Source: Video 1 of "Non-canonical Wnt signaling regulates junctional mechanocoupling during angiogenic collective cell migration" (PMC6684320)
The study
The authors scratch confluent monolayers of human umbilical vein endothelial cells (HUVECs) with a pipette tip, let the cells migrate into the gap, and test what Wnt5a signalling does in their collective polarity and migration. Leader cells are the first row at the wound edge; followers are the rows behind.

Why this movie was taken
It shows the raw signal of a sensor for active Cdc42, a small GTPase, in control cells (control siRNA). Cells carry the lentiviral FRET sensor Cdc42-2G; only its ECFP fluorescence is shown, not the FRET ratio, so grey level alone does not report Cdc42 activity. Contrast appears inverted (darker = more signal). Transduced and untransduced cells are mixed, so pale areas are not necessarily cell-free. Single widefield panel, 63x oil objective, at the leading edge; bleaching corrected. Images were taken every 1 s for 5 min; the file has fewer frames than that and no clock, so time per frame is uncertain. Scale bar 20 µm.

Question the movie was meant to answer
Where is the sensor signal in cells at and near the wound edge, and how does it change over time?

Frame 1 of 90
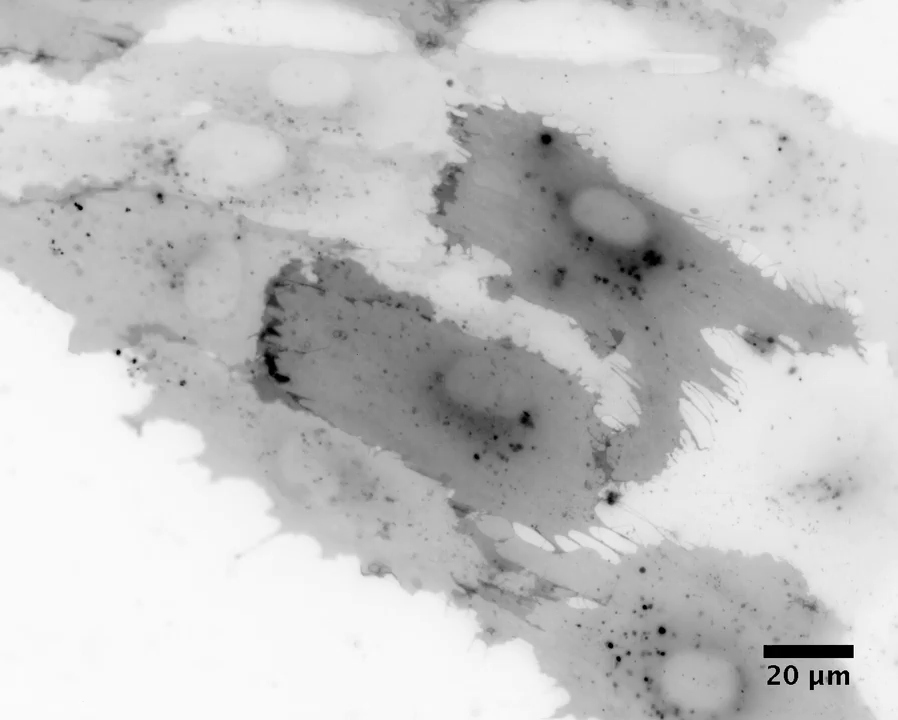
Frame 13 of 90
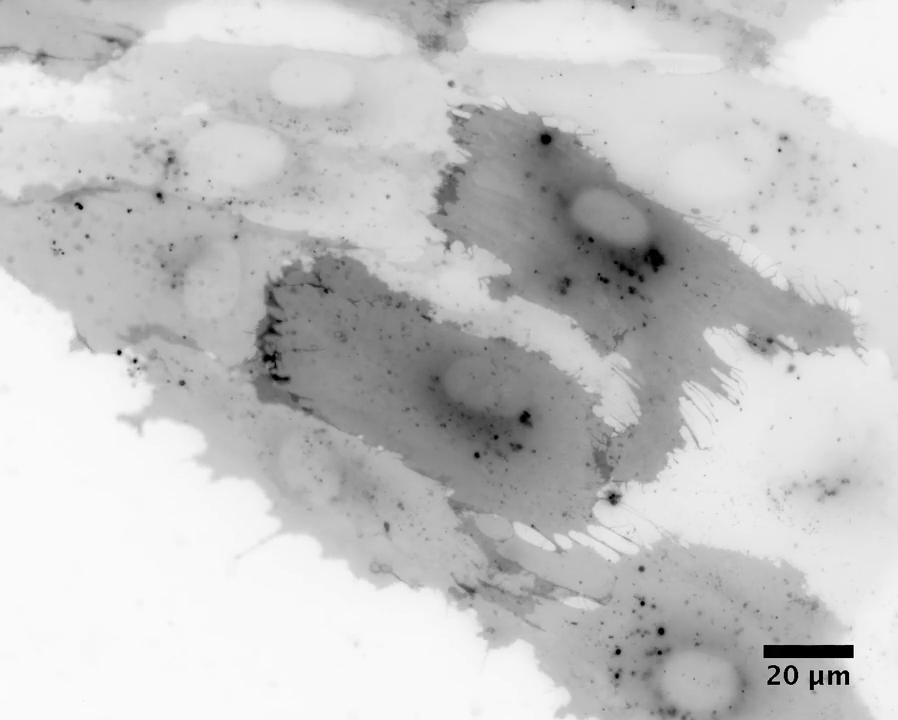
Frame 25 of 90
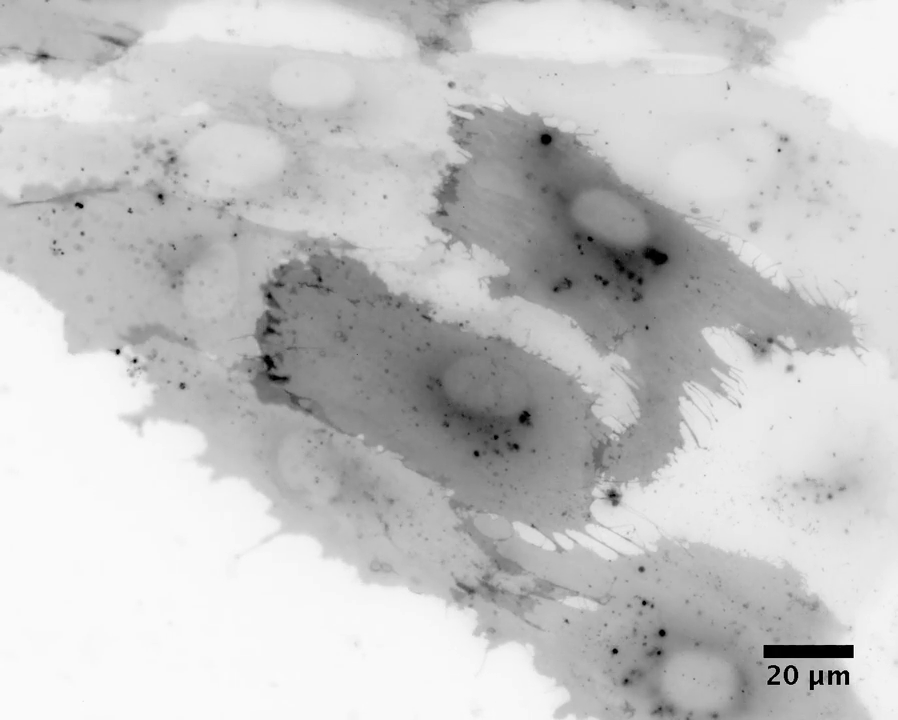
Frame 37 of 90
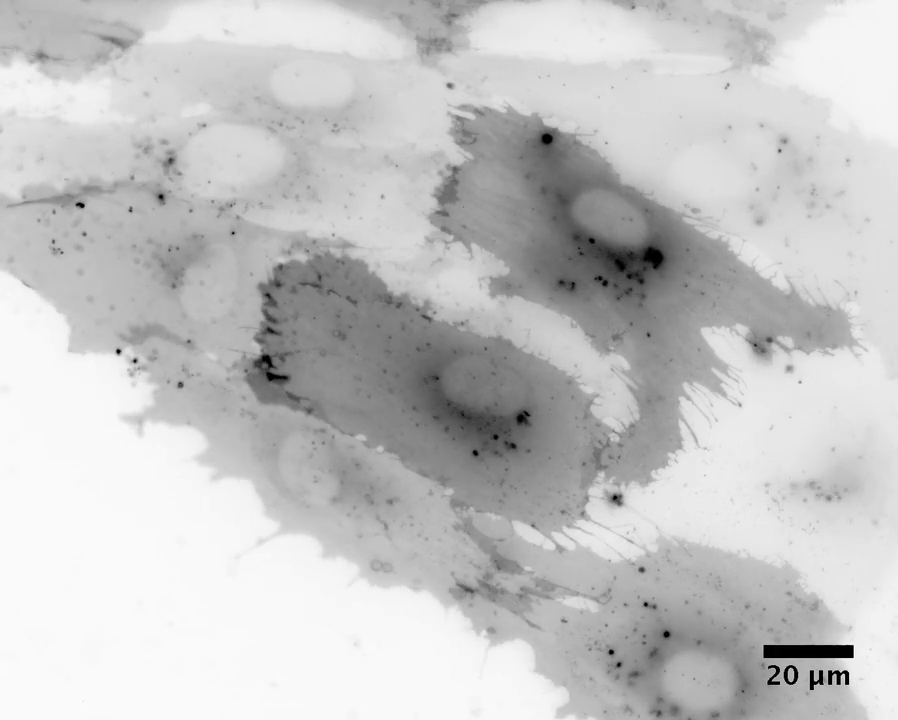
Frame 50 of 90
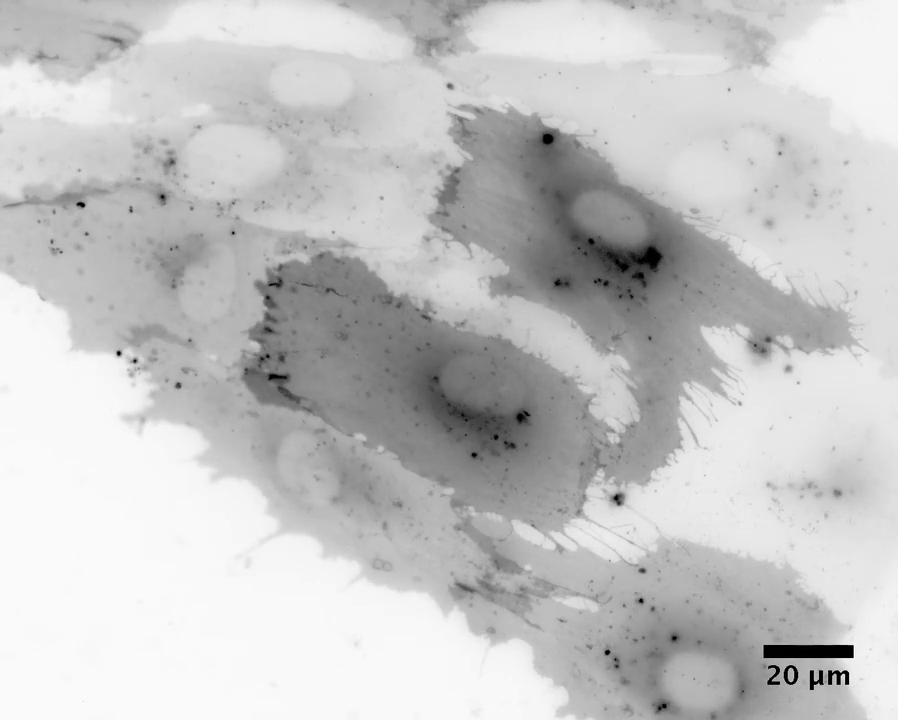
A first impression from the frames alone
Follower's dense inward-pointing junctional wedges become a regular comb of teeth and lose about half their dense signal. Seen: solid wedges at frame 1 fragment by frame 13, form slanted, fairly evenly spaced inward teeth by frame 37, shrink by frame 50 and lengthen briefly around frame 62. The neighbouring flanks have no such comb, so it is specific to the leader-facing end. Known from other endothelial work: tubular VE-cadherin junctions can point from leaders into followers. Inference: the teeth may be follower membrane wrapped around leader fingers that relax during the movie. Layered membrane could raise the widefield signal without any enrichment of sensor or active Cdc42.

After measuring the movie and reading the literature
Dark folds at leader–follower cell contact fade
In one filmed contact, dense sensor patches in a blood-vessel cell following another break into a few inward-pointing teeth and fade, but the teeth are neither regular nor mostly new, and folds elsewhere fade too.

The tests that would settle the mechanism cannot be run: nothing here labels leader membrane, VE-cadherin or membrane amount, and there is no myosin inhibition. All evidence comes from one contact in one control cell; Videos 2 and 3 show that cell again, and the only other field (Video 4) offers no comparable contact.

What is seen: dark wedges and a curved bar break up within about 13 frames, leaving a few slanted teeth pointing into the follower. ECFP signal above body level falls 54% by frame 50 and 63% by frame 62, or 52% by frame 62 against local background. The field does not drift and cell edges stay sharp, though body texture declines. In Video 3, without bleach correction, an acceptor proxy falls only 29% by the matching time, although late noise may hide some loss. The direction is secure; the size is not.

Three parts of the reading fail. Most teeth are already there in frame 1, and their spacing, about 4 µm, is not detectably more regular than chance. At frame 62 inner tips have not moved; the outer edge has advanced. And fading is not special to this end: the follower's upper flank and rear fade more, and structures in other cells also lose contrast, from almost all of it to about an eighth.

The best explanation, inferred, is a known kind of serrated leader-follower junction whose folded follower membrane remodels as a thin front edge spreads. The paper's fixed cells show serrated junctions and cryptic lamellipodia, and PMC13404086 shows folds and turnover at such contacts. Against it, tooth signal and edge area share a slow trend but are weakly coupled frame to frame, and a field-wide decline explains much of the fading.

Could layering alone, without active Cdc42, explain the signal? At matched brightness the teeth show a high ratio far more often (29-55% of pixels) than upper folds (0-21%), perinuclear material or the second bright cell (both 0%), so brightness alone is not enough. Yet plain cytoplasm at the same front end is similarly high, so the ratio is not tooth-specific. Motion between channel exposures and uncorrected bleaching limit both statements.

The paper prints this interface (Fig 9L) as junctional Cdc42 signal and counts peaks, without describing the break-up in the passages I read. What remains new is small: one Cdc42-sensor view of known junction remodelling, and a caution against reading raw ECFP darkness as activity.

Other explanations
Probabilities overlap because causes can combine.
1. Field-wide decline of folds from illumination or time, about 35%. For: upper flank, rear, specks and structures in other cells fade; body acceptor proxy drops 63 to 32. Against: leader line 0.85 and spikes 0.88 hardly fade; no dark control.
2. Display or focus artefact inflating the size of the loss, about 20% as main cause. For: apparent histogram matching; body texture drops 1.44 to 1.01; smaller loss in the uncorrected acceptor proxy (0.71 vs 0.49); near-saturation at frame 1. Against: edge and fibre sharpness steady (0.55/0.56, 2.51/2.51); the shape change itself is plain.
3. Sensor recruitment or active Cdc42 at the junction, the paper's reading, about 20%. For: higher ratio at this end than at other equally bright structures. Against: not tooth-specific; ratio decay uninterpretable because bleaching is uncorrected and the colour scale is thresholded.
4. Junction internalisation, about 10%. For: rings and dots where the bar breaks. Against: none was tracked leaving.

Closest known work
Nearest, opened in passages: PMC13404086. Same: HUVEC/BOEC asymmetric junctions reaching from leader into follower, membrane folds there, live lengthening, shortening and internalisation. Differs: VE-cadherin and BAR proteins, no Cdc42 sensor in the passages read. Left as new: only that a Cdc42 sensor's raw ECFP shows such a contact breaking up, in 1 cell.
PMC4947187 (opened in passages): junctions move under unbalanced pulling; pacsin2 on one side in mosaic HUVECs.
PMC8110786 (opened in passages): tensile asymmetric junctions with curved membrane.
PMC6159904 (Hayer 2016, engulfed cadherin fingers): not available, known only through citations.
PMC6119192, PMC7815704: abstracts only, junctional lamellipodia.

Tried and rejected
Regular spacing: not detected. Inner lengthening at frame 62: absent. Loss specific to this end: came out against. Fold-to-edge transfer: weak frame to frame. Drift: none. Focus: edges sharp, body texture falls. Loss in a channel without bleach correction: smaller. My first draft called a body-level control 'equally bright'; that was wrong and is replaced by the brightness-matched test. Video 4: no comparable contact by eye.

